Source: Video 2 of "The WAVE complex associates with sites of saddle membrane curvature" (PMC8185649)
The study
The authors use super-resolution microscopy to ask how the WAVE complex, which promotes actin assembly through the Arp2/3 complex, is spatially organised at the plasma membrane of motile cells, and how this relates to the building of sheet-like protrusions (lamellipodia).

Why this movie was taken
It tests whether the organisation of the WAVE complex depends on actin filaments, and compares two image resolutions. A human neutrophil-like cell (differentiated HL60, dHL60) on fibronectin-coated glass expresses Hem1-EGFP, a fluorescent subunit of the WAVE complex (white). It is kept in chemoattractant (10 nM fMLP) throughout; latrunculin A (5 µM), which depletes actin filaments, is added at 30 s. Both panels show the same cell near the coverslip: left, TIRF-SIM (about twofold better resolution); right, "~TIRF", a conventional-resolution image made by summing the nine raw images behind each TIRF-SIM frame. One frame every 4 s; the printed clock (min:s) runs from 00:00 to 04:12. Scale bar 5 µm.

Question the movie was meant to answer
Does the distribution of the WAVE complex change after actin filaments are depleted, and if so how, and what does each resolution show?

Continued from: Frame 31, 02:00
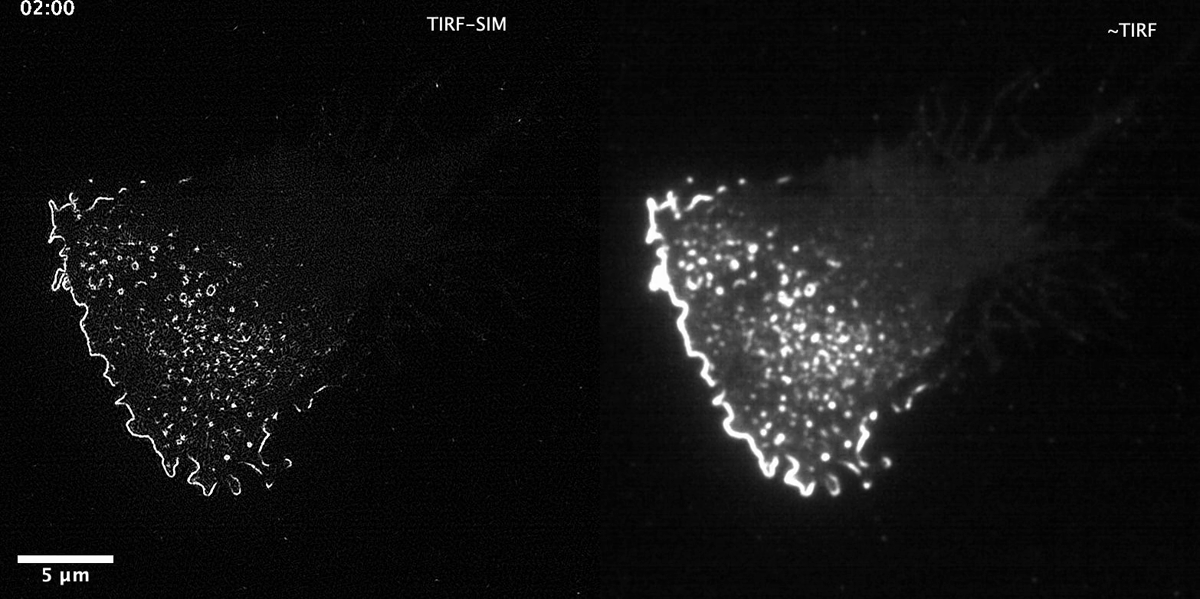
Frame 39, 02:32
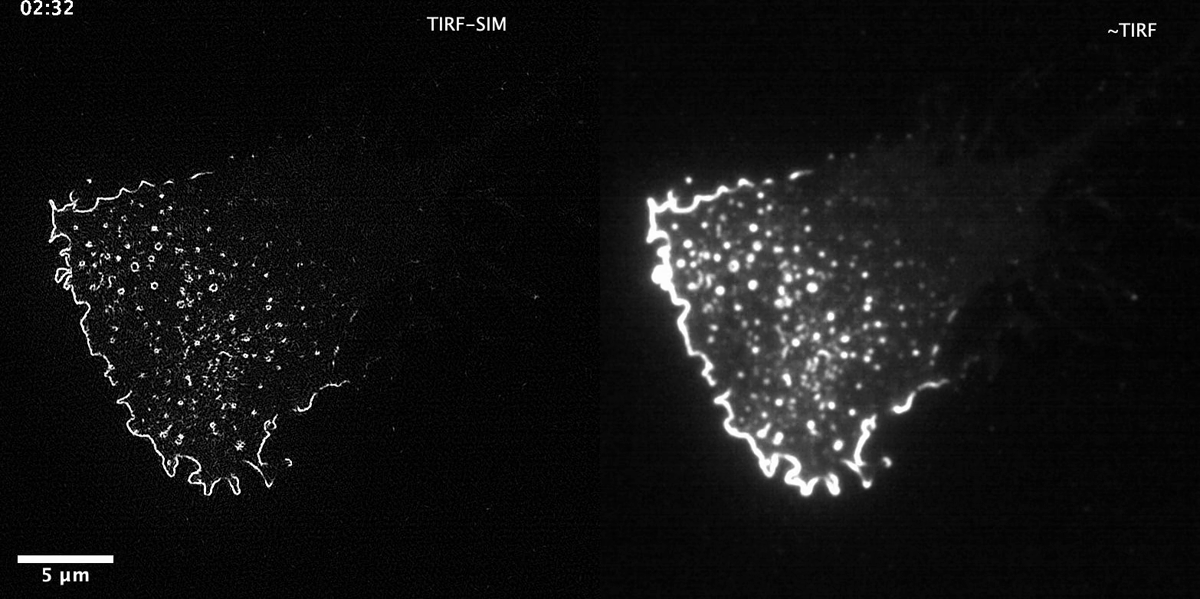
With actin depletion continuing, WAVE is settling into longer-lived membrane assemblies while its domain widens around the cell. The front line keeps nearly all its bends, whereas dots along the upper margin join progressively into a line running back from the corner, and the short trailing-margin arcs lengthen and fuse. Edge WAVE therefore needs no advance there either, probably because recruitment continues with little actin-driven removal.

On the ventral membrane, the crowded central patch thins and leaves brighter, separate, round puncta, with faint new ones reaching toward the rear. Many hold position for 10-30 s. Irregular loops and a short rod in the upper front come and go, suggesting that compact rings are the more stable form; preferred membrane curvature or self-assembly could explain this. The large central ring noted at 02:00 stays put but tightens, its hole closing at conventional resolution by 02:28, while TIRF-SIM still shows a small ring at 02:32.

The cell body dims further, consistent with cytosolic draw-down, bleaching or lost contact.

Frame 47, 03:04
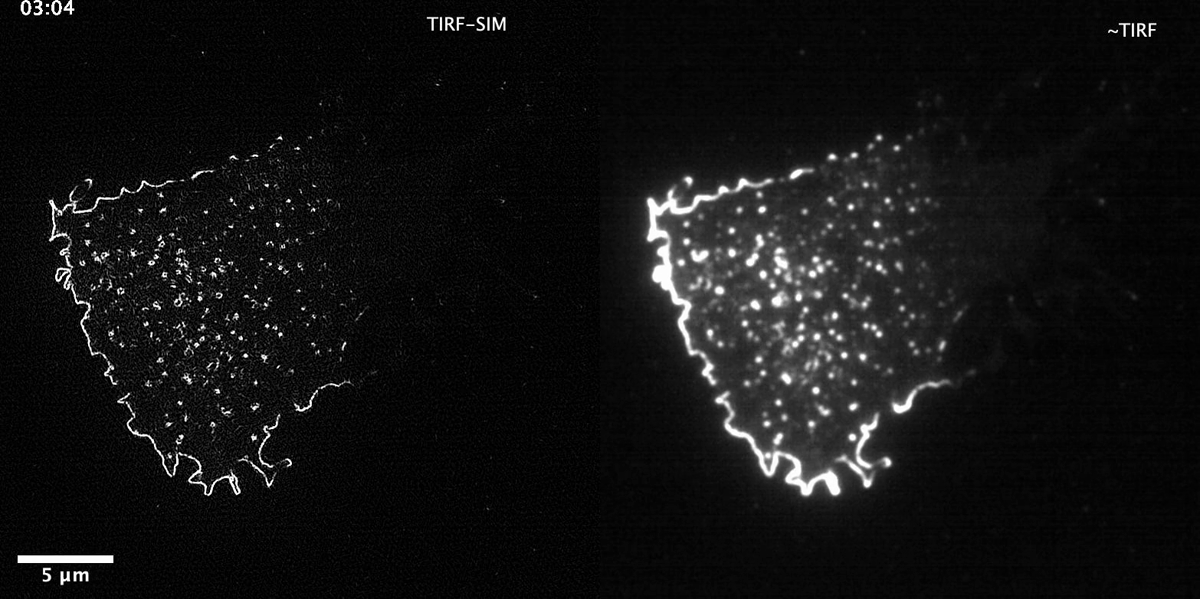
With the front still parked, WAVE keeps colonising membrane toward the rear. Faint ventral puncta behind the old domain brighten progressively into separate round spots. A row of faint dots, already present along the upper margin behind the end of the line at 02:32, brightens in place, and more dots join it by 03:00. Since spots emerge in place rather than streaming from the front, local recruitment from the cytosol is likelier than sliding, probably following spreading upstream activity with little actin left to strip WAVE off. The cell-body haze is now nearly level, so the large draw-down or loss of contact is over.

The edge pool is far steadier than the ventral one. The front keeps its contour, and isolated dots at the upper corner and lower tip grow into a loop and a connected hook. Ventrally, one ring in the upper front widens by 02:36, even at conventional resolution, and is gone by 02:44; several large neighbours give way to smaller, clustered spots. I therefore overstated ring stability: rings recur at a preferred size, but individual ones still turn over or reshape within tens of seconds, perhaps through residual removal or changes in the underlying membrane.

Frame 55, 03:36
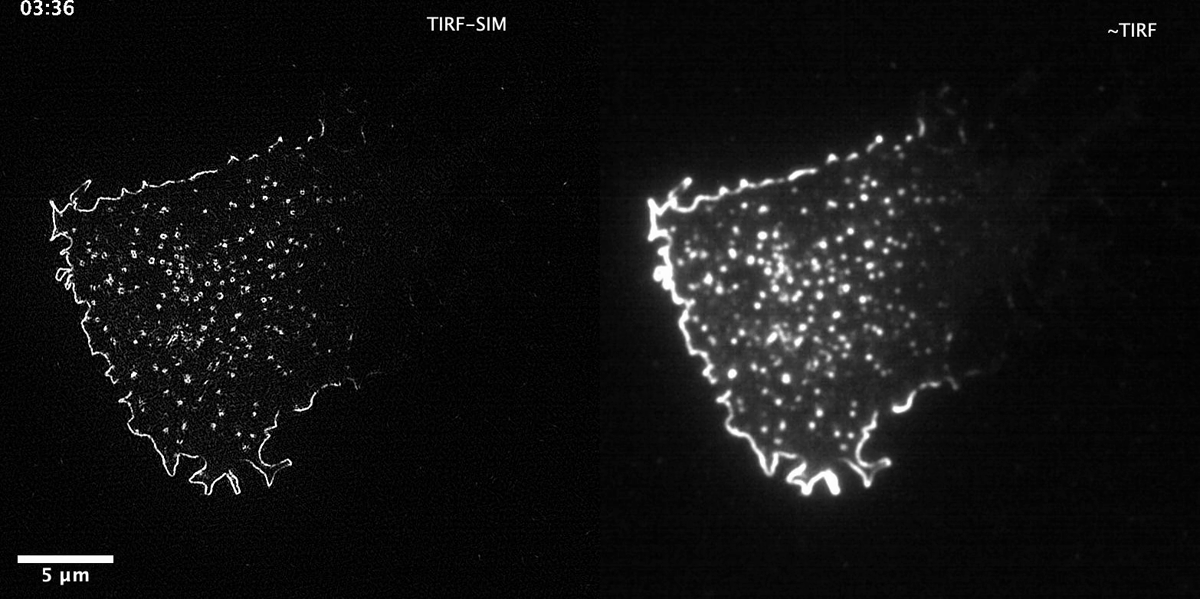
WAVE is still being recruited without protrusion, and the ventral membrane is filling with discrete assemblies of similar size. In the rear half of the old domain, faint spots brighten in place into separate puncta, and fainter ones appear beyond them. The upper-margin line also gains short arcs rearward, clearest from 03:24. Upstream activity is probably still spreading, although the far tail stays WAVE-poor.

The front keeps its contour, its WAVE line stable for over 30 s. Ventral assemblies are more changeable: a row of spots in the upper centre lasts until about 03:24, then rearranges, and an irregular branched streak lower down thins by 03:36, leaving brighter, more compact spots on either side. Even so, small rings of about 0.2-0.3 µm keep recurring in TIRF-SIM, while conventional resolution shows mostly filled dots. This supports a preferred size despite turnover of individuals, set perhaps by WAVE self-assembly or by the curvature of membrane necks. If filaments are largely gone by now, they are not needed to form rings, but residual actin is not visible here.

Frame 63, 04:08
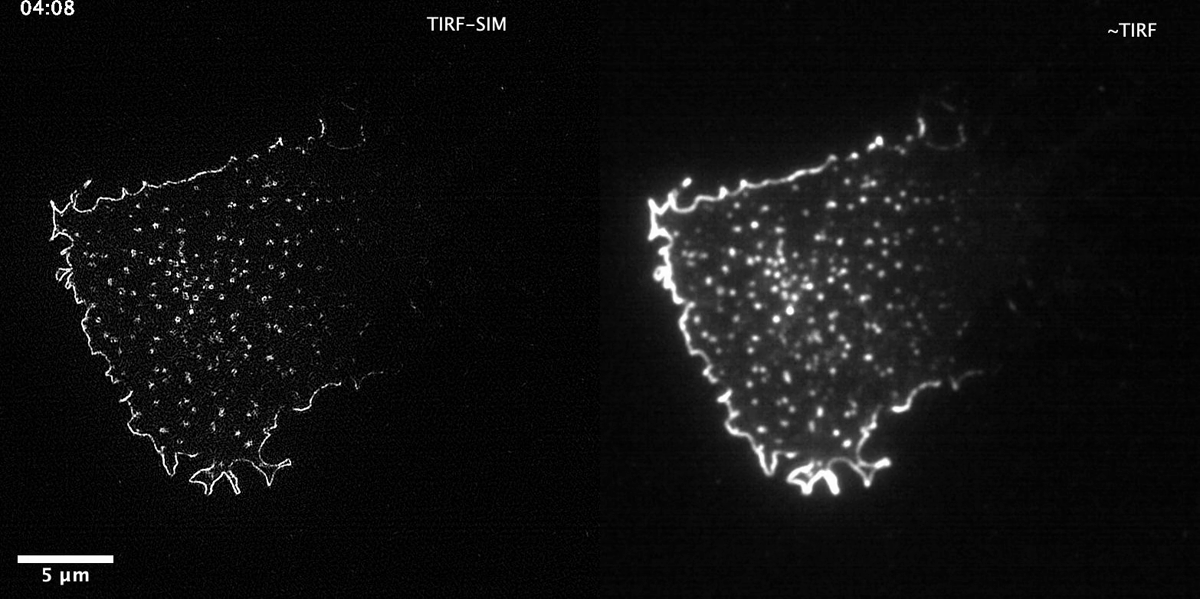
WAVE has settled into a near-steady state on a motionless cell: most of the edge pool stays fixed while ventral assemblies keep exchanging and spread more evenly. The front line keeps nearly all its bends for another 32 s, and WAVE at the rear of the upper margin extends into a curved arc by 04:00-04:04, so edge recruitment still creeps rearward without protrusion.

One site shows that edge WAVE can still be lost. In the lower front, the tip of an inward hook of the line comes away as a spot at 03:56, a streak about 1 µm long points inward from there at 04:00, and by 04:04 both are gone and the hook is shorter. A WAVE-coated fold of edge membrane may have moved inward or off the coverslip, but membrane is unlabelled.

Ventrally, the bright streaks in the centre give way to separate round spots by 03:48, and faint puncta continue to fill in toward the rear. One spot in the upper front holds its place throughout, whereas a tight central cluster appears by 04:04 and has partly dispersed 4 s later. Assembly and loss therefore continue long after latrunculin, probably through residual or actin-independent removal. Many spots are dimmer, which sharing of a limited pool or bleaching could explain.

Small rings still recur in TIRF-SIM more than 3 min into the drug, so filaments are probably not needed to form them, though actin itself is unlabelled.

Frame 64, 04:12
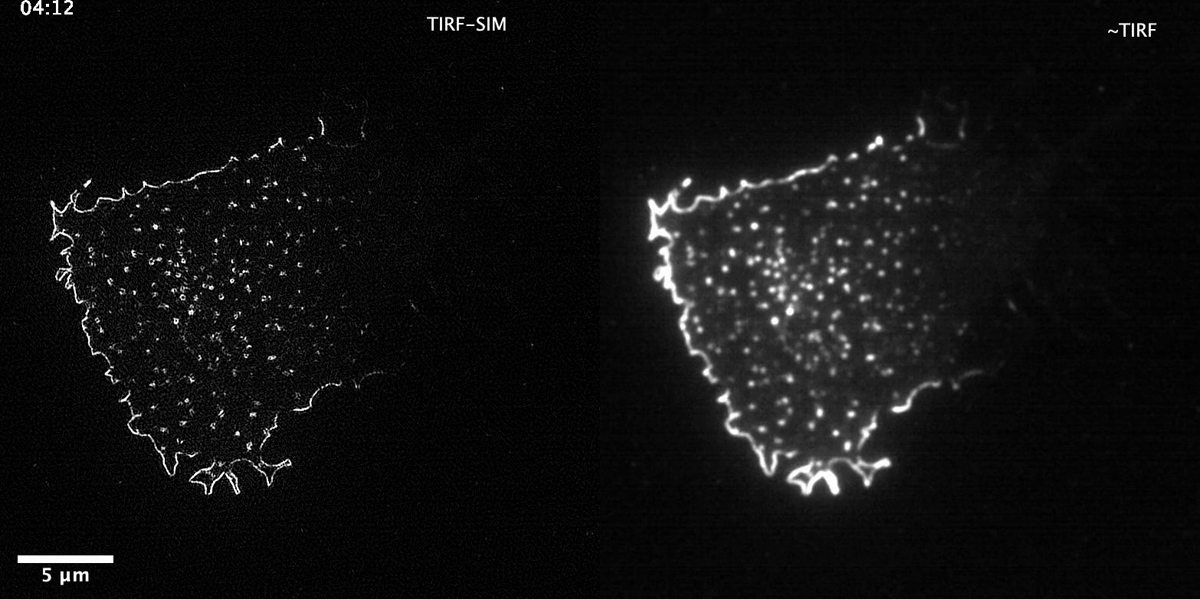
The drugged cell barely changes over these last 4 s, which makes this interval a fair match to the pre-drug ones. With actin intact, the front moved about 0.5 µm and most ventral puncta were replaced in 4 s. Now the edge keeps nearly every bend, and most bright puncta stay in place. Turnover is slowed rather than stopped: near the lower tip a faint pair gives way to one brighter spot, and the thin WAVE link from the lower trailing margin to the tip straightens and breaks.

Overall, actin depletion did not abolish WAVE's membrane organisation. It left WAVE on a stalled edge, spread its domain rearward and lengthened its dwell, consistent with lost actin-dependent removal. TIRF-SIM shows many ventral assemblies as small rings that conventional resolution renders as dots. Ring formation therefore probably needs no filaments, though actin is unlabelled, and WAVE self-assembly or association with curved membrane could each explain the recurring size.

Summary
In a chemotaxing neutrophil-like cell, Rac-GTP and acidic phospholipids are known to recruit WAVE. WAVE activates Arp2/3, and the resulting actin pushes the membrane and, in earlier neutrophil work, negatively regulates Hem1 [PMC10332813]. With actin intact (00:00-00:28), the front advanced about 4 µm, near 0.14 µm/s, while the rear was drawn in. Hem1 rode the edge as a broken, constantly rearranged line, and ventral puncta were largely replaced every 4 s.

Latrunculin, added at 00:30, took seconds to act: the front still advanced at 00:36, slowed by 00:40 and had stopped by about 00:44, and rear retraction ended at nearly the same time. Ventral puncta became longer-lived at that moment, when edge and ventral WAVE had dipped to about 70% of the pre-drug level. WAVE then recovered, puncta brightening from about 00:52. The stalled front line fused into smoother stretches by 01:12, and the upper and trailing margins spread outward. By 02:32 WAVE lined much of those margins, and by 04:12 discrete puncta had spread well rearward, leaving the far tail WAVE-poor. Cell-body haze fell mainly between 01:48 and 02:40, a step that fits recruitment from the cytosol better than steady bleaching, though lost contact is possible. Slower actin-dependent removal, with recruitment continuing, probably explains this.

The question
Yes, the distribution changes, and the movie shows this clearly for one cell. Compare 00:28 with 01:32, 02:32 and 04:12: WAVE goes from a broken, advancing line with short-lived puncta to a persistent line on a stalled edge, a wider domain and longer-lived, discrete ventral puncta. About 60-90% of bright puncta then survive 4 s, against roughly a quarter before. TIRF-SIM shows a clear subset as rings of about 0.2-0.3 µm, where conventional resolution shows mostly filled dots; only the largest, about 0.5 µm, look hollow in both (for example 01:44-02:00 and 02:36).

The movie only partly answers whether WAVE organisation is independent of actin. Filaments are unlabelled, so residual actin cannot be excluded, and there is no vehicle control. Before the drug, the dense, fast-changing puncta are too poorly resolved to tell whether rings are already present. The movie also does not show what sets ring size.

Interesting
1. The WAVE domain spreads rearward, with ventral spots brightening in place, yet spares the far tail. Actin may normally confine polarity signals, while a rear inhibitor or limited Hem1 stops the spread; in Dictyostelium, PIP3 waves travel even under latrunculin A [PMC10332813]. I am confident of the spread, less so of the cause. Imaging Rac or PIP3 reporters with Hem1 during latrunculin, with and without myosin inhibition, would test this.

2. Late in the drug, most edge WAVE keeps its bends for over 30 s while ventral rings still form and disappear; one front hook that lost its tip at 03:56-04:04 is an exception. Removal may differ between the two sites, or their membrane shapes may differ in stability. I am fairly sure of the contrast. FRAP or single-molecule dwell times at both sites, with a membrane marker, would show whether molecules or only structures are stable.

3. Puncta became long-lived just as protrusion stopped, before WAVE accumulated. Removal may therefore depend on ongoing polymerisation rather than on filaments being present. The order is clear; the cause is not. Labelled actin with a slower latrunculin dose, or jasplakinolide to stop turnover while keeping filaments, would separate these.

